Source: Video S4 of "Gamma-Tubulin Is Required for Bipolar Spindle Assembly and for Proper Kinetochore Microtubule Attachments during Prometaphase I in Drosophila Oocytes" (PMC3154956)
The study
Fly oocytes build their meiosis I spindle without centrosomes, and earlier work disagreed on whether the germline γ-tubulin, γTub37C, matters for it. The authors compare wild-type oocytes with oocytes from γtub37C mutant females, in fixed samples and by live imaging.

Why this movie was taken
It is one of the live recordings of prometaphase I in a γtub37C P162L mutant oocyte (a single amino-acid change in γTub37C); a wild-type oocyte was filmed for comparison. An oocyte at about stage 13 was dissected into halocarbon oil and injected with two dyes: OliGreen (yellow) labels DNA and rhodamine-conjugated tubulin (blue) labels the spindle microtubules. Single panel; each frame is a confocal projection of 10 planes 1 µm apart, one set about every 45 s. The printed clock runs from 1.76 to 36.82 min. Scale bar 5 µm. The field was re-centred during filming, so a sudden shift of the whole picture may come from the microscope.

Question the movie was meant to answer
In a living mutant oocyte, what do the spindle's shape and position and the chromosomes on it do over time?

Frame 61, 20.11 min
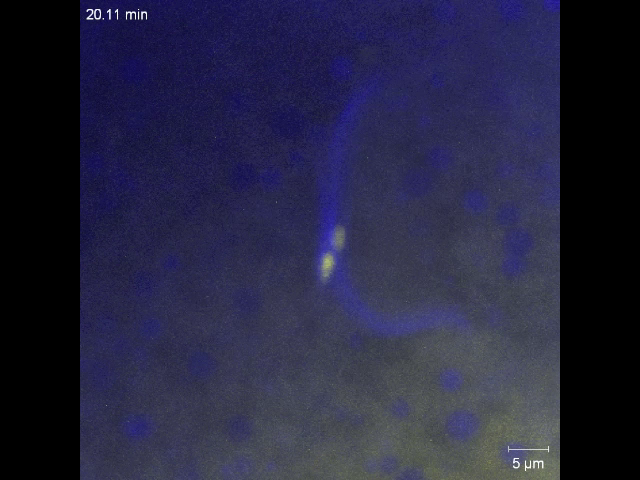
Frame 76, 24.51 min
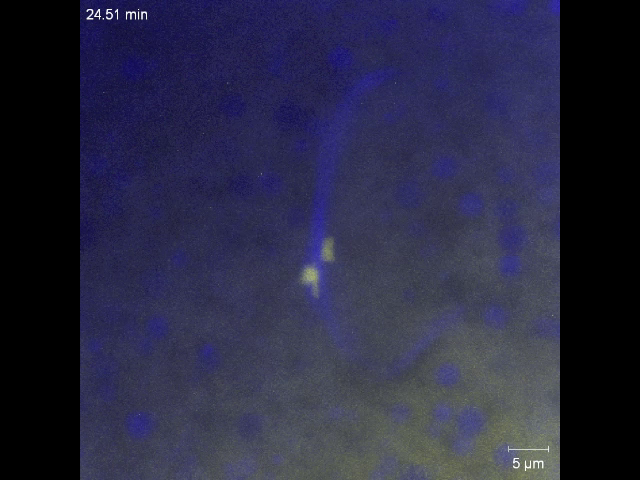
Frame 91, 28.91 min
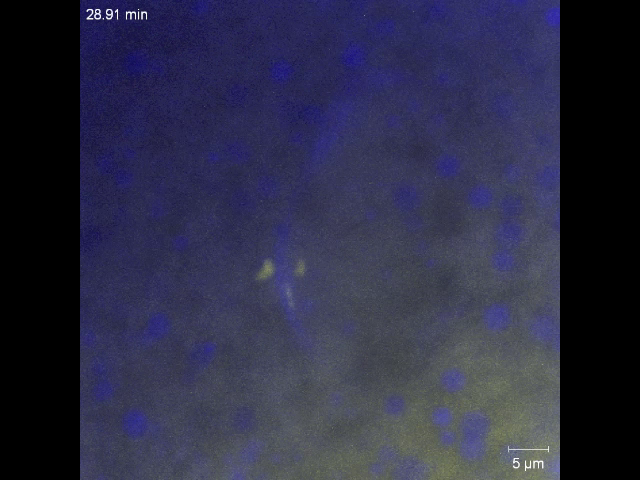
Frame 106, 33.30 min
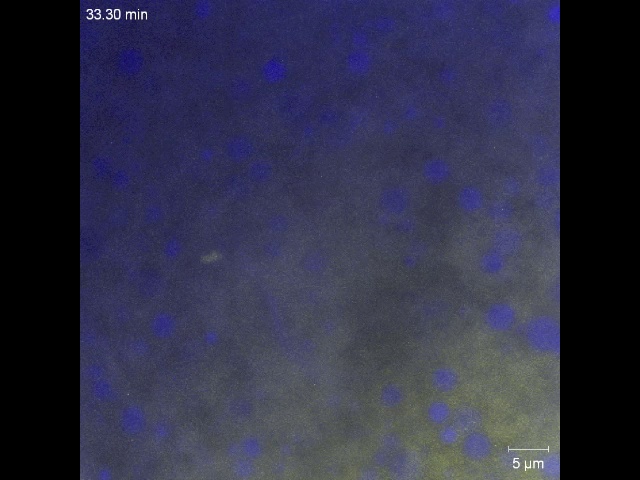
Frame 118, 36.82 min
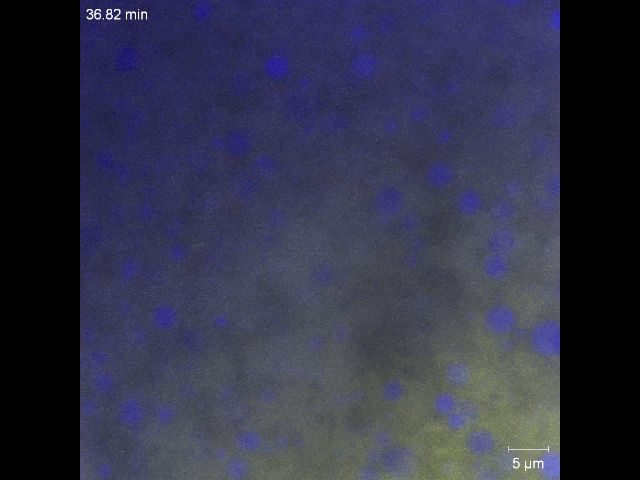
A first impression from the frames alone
A chromosome body leaves sideways, across the bundle, at up to about 2 µm/min. Seen: this lobe moves about 7 µm outward from 28.91 to 33.30 min, and by 31.55 min lies clear of any visible tubulin, while the smaller lobe and streak remain near the strand; nearby droplets move less and, at the end, in the opposite direction. Poleward travel would run along the bundle. Inference: it may be pulled by fine or out-of-stack fibres, carried by a second bundle that frayed from the bow, or expelled after losing attachment. Directed motion without visible microtubules makes it worth checking.

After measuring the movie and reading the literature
Chromosome glides sideways off a dissolving spindle
In one mutant fly egg, as the spindle thins and vanishes, one of three chromosome bodies slides about 7 µm sideways, partly carried along with the moving spindle strand and nearby cytoplasm and partly on its own; what moves it is untested.

What could not be tested comes first: these are projections of one oocyte, with no depth, no kinetochore or actin label and no microtubule perturbation, so the cause of the motion is inference. The absence of tubulin at the lobe is also weakly tested: when the lobe overlapped the strand (frames 82-85) the same window gave only +9.4 grey levels, the 95th-97th background percentile, and frames 103-112 were all slightly positive. A fine bundle would be missed.

What is seen is real. As the bowed meiotic spindle of a γtub37C P162L oocyte thins, its DNA lies in three bodies: a larger outer lobe, a smaller inner lobe and a streak in the strand. One of the three, the larger lobe, moves 7.3 µm from 28.91 to 33.30 min, peaking near 2.1 µm/min and then slowing. Its gap to the strand grows from 1.2 to 3.1 µm over frames 88-100.

Much of the early motion is shared. Over frames 88-100 the strand sweeps outward 3.6 µm while the lobe moves 6.2 µm, and 7 of 9 nearby droplets move about 1 µm the same way over frames 91-97, when the lobe moves 3.5 µm. The smaller lobe is not expelled the other way: it too moves left, more slowly than the strand, and is left behind. Over frames 97-109 the larger lobe covers another 4.4 µm while the lower strand stays still and the median droplet moves 0.3 µm. The upper strand at the lobe's height has by then faded, so the bow's apex may have kept moving out of view.

The best account is that the chromosomes lose their hold as the spindle dissolves and are separated by the sweeping bow, flow and residual forces. Because inertia is negligible at this scale, the late glide needs a continuing pull or flow, and fine or shed microtubules are a strong rival. Video S3 shows tubulin arcs shed sideways with a small DNA spot among them, but none of the three other movies shows the same glide; in the wild-type frames viewed the chromosomes stay on the spindle.

The authors already say that in Video S4 the spindle dissolves and 'the moving chromosomes disperse', and Figure 5C shows separated DNA masses without visible microtubules in fixed null oocytes. What remains new is the measurement: direction, speed and the share of motion common to strand and cytoplasm. I rate this a real detail of a reported event, of modest interest.

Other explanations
1. Pulled by, or riding on, a fine or shed bundle. About 30%. For: late motion persists; the long axis turns toward travel; small positive tubulin excess at frames 103-112; shed arcs in S3. Against: no fibre seen ahead of or at the lobe, but the test is too weak to exclude a bundle fainter than the strand; the faint diffuse tubulin in the lobe-centred average lies behind the lobe.

2. The bow swings outward and deeper with the lobe still attached. About 10%. For: bow and lobe move together before frame 88; the middle of the bow disappears first, so its apex could be out of the stack; the halt of the lower strand does not show that the apex halted. Against: at frames 88-100 strand and lobe are both visible at the lobe's height and their gap grows from 1.2 to 3.1 µm. Depth unknown.

3. Local cytoplasmic flow as main cause. About 6%. For: 7 of 9 droplets move 0.8-1.4 µm left over 91-97; the few droplets nearest (2-4) moved about 0.8 µm per step at frames 85-91. Against: lobe about 2.5-4.5 times faster than those left-moving droplets at 91-97; median droplet shift only -0.3 µm over 97-109. Droplet depth is unknown.

4. Focal drift across a tilted object. About 2%. The lobe is about 3 µm long but its centre moves 7 µm.

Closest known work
Nearest: PMC3154956 (source, opened): same movie, dissolution and dispersal stated in words. Left as new: the track, speed, sideways direction and share of motion common to the strand.

PMC2615114 Hughes 2009 (opened, passages): live chromosome movements, same imaging method; passages read describe movement out from the midzone on an intact spindle.

PMC3022845 Endow & Hallen 2011 (opened, passages): frayed and split γTub37C mutant spindles live; no chromosome tracks in passages read.

PMC3681601 Colombié 2013 (opened, passages): augmin mutant, chromosomes spread within a robust spindle.

PMC6168254 Romé & Ohkura 2018 (opened, passages): reduced spindle microtubules when γ-tubulin recruitment fails; no sideways glide in passages read.

PMC10807755 spindle F-actin 2024 (opened, passages): DNA units apart from the main mass after actin disruption; different stage and cause.

Not opened, search result only: PMC6905857, PMC5626551, PMC4608789.

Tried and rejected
Stage re-centring: the one jump is at frames 49-52, before the event; median droplet shift at most about 0.3 µm per step later. Saturation: about 0.04% of blue pixels. Hidden tubulin: contrast enhancement, lobe-site excess and a lobe-centred median showed no fibre, at limited sensitivity, with background rising through the movie. My first wording, that both lobes move off opposite sides, was dropped: the smaller lobe is overtaken by the strand. My first droplet tallies were wrong and are corrected from a check. Earlier comparison of lobe excess with strand peak height used two different measures and is replaced by the same-window values at frames 82-85. Strand positions after frame 103 in a check are background maxima and discarded. Not run: a seeded faint-bundle detection test; not possible from this file: depth, cold or colchicine, kinetochore label. S3 bar not found by threshold, so no µm values for S3.

